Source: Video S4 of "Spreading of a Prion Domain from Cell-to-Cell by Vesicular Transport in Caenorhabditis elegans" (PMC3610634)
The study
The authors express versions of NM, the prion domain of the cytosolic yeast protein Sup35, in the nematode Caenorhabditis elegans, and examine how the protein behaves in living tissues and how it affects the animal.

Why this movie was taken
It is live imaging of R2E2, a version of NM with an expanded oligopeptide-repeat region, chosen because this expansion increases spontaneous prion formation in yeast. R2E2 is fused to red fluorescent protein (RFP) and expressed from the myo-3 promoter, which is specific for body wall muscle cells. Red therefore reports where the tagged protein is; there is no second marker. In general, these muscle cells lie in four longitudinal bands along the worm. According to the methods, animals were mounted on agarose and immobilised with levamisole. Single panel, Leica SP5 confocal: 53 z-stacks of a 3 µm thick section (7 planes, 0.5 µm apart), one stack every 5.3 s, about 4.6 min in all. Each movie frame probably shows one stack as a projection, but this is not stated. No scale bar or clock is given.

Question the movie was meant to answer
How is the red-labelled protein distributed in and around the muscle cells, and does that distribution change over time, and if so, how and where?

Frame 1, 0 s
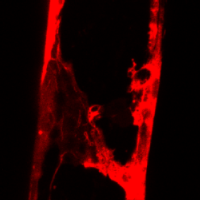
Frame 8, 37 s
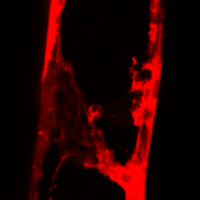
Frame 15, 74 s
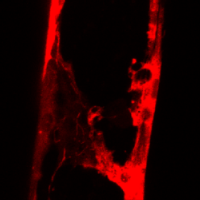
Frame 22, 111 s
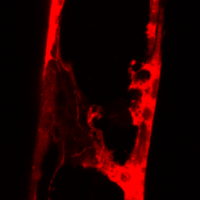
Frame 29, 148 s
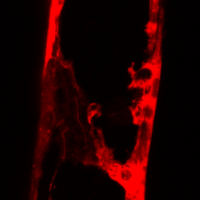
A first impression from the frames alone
The dim region holds several nucleus-sized dark spaces, so it may not be a single muscle cell. Seen: the tubule-bearing dim region has uniformly low signal, a sharp inner boundary, and at least two or three rounded dark spaces, including the one bordered by the ring-like loop. Established: body wall muscle cells are mononucleate, the main hypodermis is a syncytium, and myo-3 is muscle specific. Inference: if more than one dark space is a nucleus, the region is a syncytial or multicellular non-muscle tissue, or several low-expressing muscle cells. In the first case the mobile tubules would be R2E2 already transferred out of muscle. In the second they would be ordinary muscle compartments. The movie's biological meaning depends on which holds, and single-channel frames cannot decide; the dark spaces may be vacuoles, fat droplets or large organelles.

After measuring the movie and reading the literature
Dark holes do not make it multi-nucleate
The dim patch in this worm really holds several steady round dark holes, but a single marked muscle cell in the same study also holds several (though smaller) ones, so the patch is probably one or two weakly expressing muscle cells and nothing shows it to be a multinucleate non-muscle tissue.

The tissue identity of the dim region cannot be tested in this single-colour movie: there is no DNA dye, muscle or hypodermal marker, or brightfield image. What can be tested is whether its dark spaces are real, and whether several of them imply several nuclei.

They are real. Eight dark foci recur in independent odd- and even-frame averages, with none in black tissue or noise surrogates. The seven rounded ones stay darker than their surroundings in 89-100% of frames, though two nearly vanish late, when focus probably drifts. They measure 2.3-4.0 µm on a scale estimated from the published still. The loop at one hole comes and goes while the hole stays, so it is not a nuclear rim.

Several holes do not imply several nuclei. In Video S5, the one marker-filled muscle cell I measured (1 of 1) has five holes in each channel, in an area similar to the dim region. Both enlarged marked-muscle panels of Figure 5 show many holes plus one larger nucleus-like one. One measurement goes against an easy match: six of the eight S4 foci are larger than the largest hole in the S5 cell. Dark spaces of 3.1 and 3.4 µm do occur in the bright muscle band of the same S4 worm, but how many cells that band contains is unknown. The number of holes is thus explained; their size and contents are not. Vacuoles or large vesicles are inferred, and the autophagic vesicles seen by electron microscopy are mostly smaller.

Dimness is not a sign of non-muscle tissue either. Dim muscle cells beside bright ones are outlined in Figure 6, and an RFP-only worm has a dim cell with thin tubules. The S4 region also has a diffuse fill well above background, whereas recipients are vesicular: all four coelomocyte examples in Figure S3, and the tissue near exported tubules in Video S7. Exposure, and for S7 source tissue, differ, so this supports local expression without proving it.

My reading, about 75% likely, is one or two weakly expressing muscle cells. A brightness step and two round bodies leave open which. Uptake into hypodermis remains possible because a review reports muscle-to-hypodermis transfer, but no image of a hypodermal recipient was available to compare.

The first reader's caution stands in part. The authors themselves say cells are hard to tell apart without a second marker, and their still of this movie has no outlines. Video S4 alone therefore cannot prove transfer between cells. That is a missing control, not a discovery.

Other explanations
(a) Two or more weak muscle cells rather than one: a variant inside the favoured view, about an even chance. For: brightness step at x about 55, nucleus-like ring in the strip (y120,x47) and a second round body (y123,x71). Nuclei and cell border are inferred. Fading does not separate them (0.52 against 0.47).
(b) Hypodermal syncytium or other non-muscle recipient, about 0.1. For: a review states muscle-to-hypodermis transfer in this system; the S4 holes are larger than those in the marked S5 cell. Against: diffuse fill, unlike the vesicular recipients; RFP-only dim muscle cells exist. No hypodermal recipient image was available to compare.
(c) Another myo-3-expressing muscle or sheath cell, about 0.1; not tested.
(d) Out-of-focus haze, about 0.02: inner edge about 2 µm wide and stable internal structure.
(e) Noise, projection or compression artefact, about 0.02: 8/8 split-half match, empty controls, holes visible in the published still.

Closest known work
Nearest: PMC3610634 (source, opened). Same movie and still; single marked BWM cells with multiple holes, and neighbouring BWM of unequal brightness. What is left: it does not comment on the holes or prove the identity of the dim region, and the S4 holes are larger than in the one marked cell I measured. That is an unanswered control, not a new finding.
PMC7464663 (review, opened): states spreading between muscle cells and from muscle to hypodermis, citing the source and Sandhof et al.; basis of rival (b), not about this region. Sandhof et al. was searched for and not found.
PMC4574298 (opened, keyword passages): dynamic tubular lysosomes in Drosophila muscle; same kind of compartment, other animal, no transfer.
PMC8339713 (opened, keyword passages): muscle exophers; passages did not bear on this.
PMC10085801 (abstract opening only): red fluorescent proteins can be cleaved and accumulate in lysosomes; a caveat for red tubules.

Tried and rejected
Counting holes as nuclei: rejected, 5 holes in 1 of 1 marked muscle cell. Claiming the S4 and S5 holes are the same size: tested at matched pixel scale and failed, 6 of 8 larger. Loop as a nuclear rim: rejected, transient. Haze, noise and compression: rejected. Separating strip and dim region by fading: inconclusive. EM vesicles as the holes: sizes do not match.

